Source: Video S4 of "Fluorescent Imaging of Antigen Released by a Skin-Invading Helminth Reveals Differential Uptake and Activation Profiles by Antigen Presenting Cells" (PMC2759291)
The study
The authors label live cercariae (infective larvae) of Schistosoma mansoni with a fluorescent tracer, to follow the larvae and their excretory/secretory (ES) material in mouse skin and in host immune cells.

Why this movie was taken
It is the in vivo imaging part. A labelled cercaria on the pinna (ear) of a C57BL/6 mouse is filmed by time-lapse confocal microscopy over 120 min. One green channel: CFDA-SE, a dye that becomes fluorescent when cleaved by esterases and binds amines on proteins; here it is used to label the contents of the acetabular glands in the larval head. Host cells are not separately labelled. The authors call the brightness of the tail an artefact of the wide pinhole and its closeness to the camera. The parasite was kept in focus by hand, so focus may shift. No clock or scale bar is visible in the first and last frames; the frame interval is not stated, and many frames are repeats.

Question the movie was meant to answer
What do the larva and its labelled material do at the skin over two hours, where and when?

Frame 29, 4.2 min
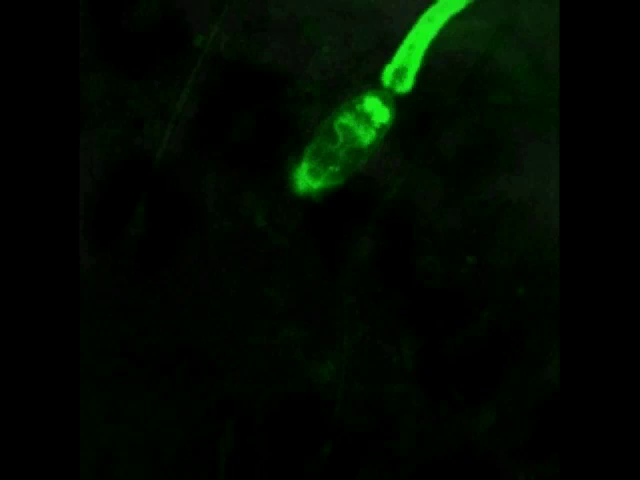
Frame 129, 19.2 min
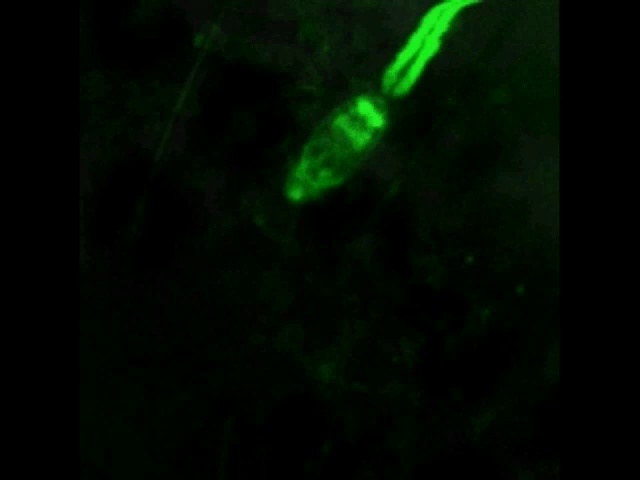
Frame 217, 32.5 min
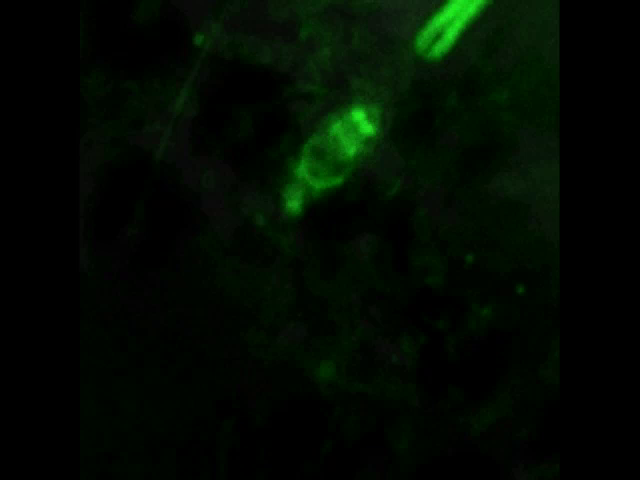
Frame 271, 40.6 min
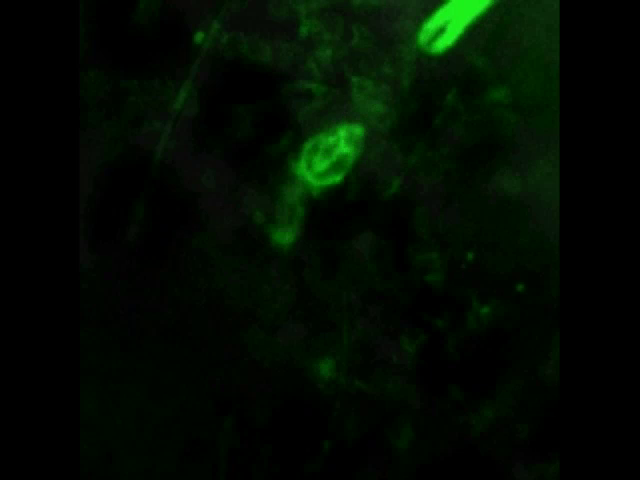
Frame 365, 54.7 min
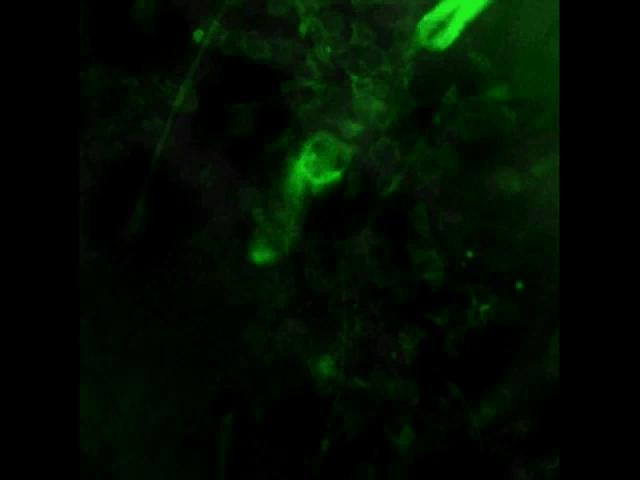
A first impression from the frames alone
The ring's bright crescent may be older than the threading: a streak lies at nearly the same skin position from about 3 min to the end. Seen: the close-ups use one fixed crop. In it, a bright streak along one flank of the larva's front half at 3.3-30.8 min lies at nearly the same place, by eye, as the ring's front edge at 32.5-61.7 min and the crescent that outlasts the larva at 74-120 min. The notes treat the ring as something revealed or left during passage. Inference: the larva may have been pressed against, or seated in, a pre-existing skin structure such as a follicle opening or wrinkle from the first minutes. Alternatively, its own body edge rested there and left labelled material on tissue. The early streak moves little while the rest of the body changes shape, which fits a structure outside the larva, but the larva was also nearly stationary then, so a body-wall line is possible.

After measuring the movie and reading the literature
Larva slides past a skin-fixed bright edge early
In one filmed larva, a bright edge beside its front half keeps its place on the mouse skin from about 3 to 10 minutes onward while the head and rear slide past it, and the same edge is still there as the front of the ring at the entry site two hours later.

Two tests could not be run: the larva covers the site from frame 1, so there is no bare-skin baseline, and no z-stack or host label shows what the streak is. This is one larva; the only comparable movie, Video S5, leaves no ring (0 of 1).

The first reader asked whether the bright front arc of the ring is older than the threading of the larva through it. Its position is. The skin drifts 8-9 px over the movie. After registration, a ridge can be followed without a break from frame 71 (10.6 min nominal) to the end; from about frame 15 to 63 it is only a shoulder or weak ridge on the body edge.

The decisive question is whether it belongs to larva or skin. Over frames 23-231 the streak stayed within 1.5 px of its skin position in 21 of 26 samples. The body flank just behind it did so in 5 of 26, the posterior gland in 5 of 26 and the head in 11 of 26. Between frames 31 and 215 the flank moved 9 px down and 12 px left while the streak moved 0 px, and a synthetic slide was recovered exactly by the same method. When the skin later shifted, the streak shifted with it. So the larva slides past an edge set by the skin, securely from about 10 min and probably from about 3 min.

Some measurements cut against a clean story. The opposite flank of the front half is equally still, 21 of 26, so body wall held in a fixed opening could look the same. In frames 39-63 part of the streak shifts up to 3 px the way the rear does. After frame 239 only 17 of 71 samples are within 1.5 px of frame 327, though 61 of 71 are within 2.3 px. The whole late ring fits early frames poorly, so the claim covers the front arc only.

Cause is untested. Labelled larval material on the rim is likeliest, given the authors' report of release at about 10 min and a ring at about 25 min and vesicles leaving the head in vitro. Brightening does not prove deposit growth, since skin specks brighten too. A pre-existing follicle or fold is not shown; no distinct ridge is present at frame 7, but an unlabelled fold is not excluded. Follicle entry is described as minor.

The paper reports the ring and its Fig. 5A shows the streak unmarked. What remains new is a modest refinement of when the position of that arc is set.

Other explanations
1) Body wall held against a fixed opening, later replaced by a deposit. For: before frame 71 the streak is only a shoulder on the body edge; a body squeezed through a fixed opening keeps its outline; the opposite front flank is also still in 21 of 26 samples. Against: the neighbouring flank moves up to (9,-12) and the streak's end stays put, with no break on withdrawal. Still possible; about 0.3 for the earliest part. It keeps the skin-fixed position but not the early deposit. 
2) Pre-existing follicle mouth or fold. For: skin-fixed. Against: no baseline, no distinct ridge at frame 7, where about 10% of the late ridge would be picked up if in the same plane and additive. Follicle entry is called minor, about 4% in human skin (citing Haas and Haeberlein 2009), and was not seen in that mouse-ear study. About 0.15; an unlabelled fold cannot be excluded. 
3) Codec or repeated-frame artefact. Against: streak moves about 5 px with the skin. Below 0.03.

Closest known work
Nearest: PMC2759291 (source, opened): same movie and ring. What is left as new: the position of the ring's front arc is already set in the skin by about 3-10 min, while the larva slides past it. PMC2467291 (opened, passages): acetabular proteins from cercarial tunnels in human skin at 30 and 120 min, with tunnel histology; no live timing or rim. PMC4365920 (opened, passages): follicle entry as a minor route. PMC7117656 (opened, no matching passage) and PMC2442878 (opened, passages): reviews, nothing on this. Other hits not opened.

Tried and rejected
Registration with a +/-4 px search hit its limit and was redone. The TOP patch and the spot near the entry gave unreliable early shifts and were dropped. Claim for the whole ring rejected: template fit only r 0.3-0.6 in early frames. Growth of the deposit rejected. Claim for frames 1-15 rejected: larva still repositioning by more than 10 px, and the streak match at frame 7 fails. Gland matches after frame 231 have low r and were not used; the flank match at frame 231 reverses direction and is probably wrong, but was kept in the counts.

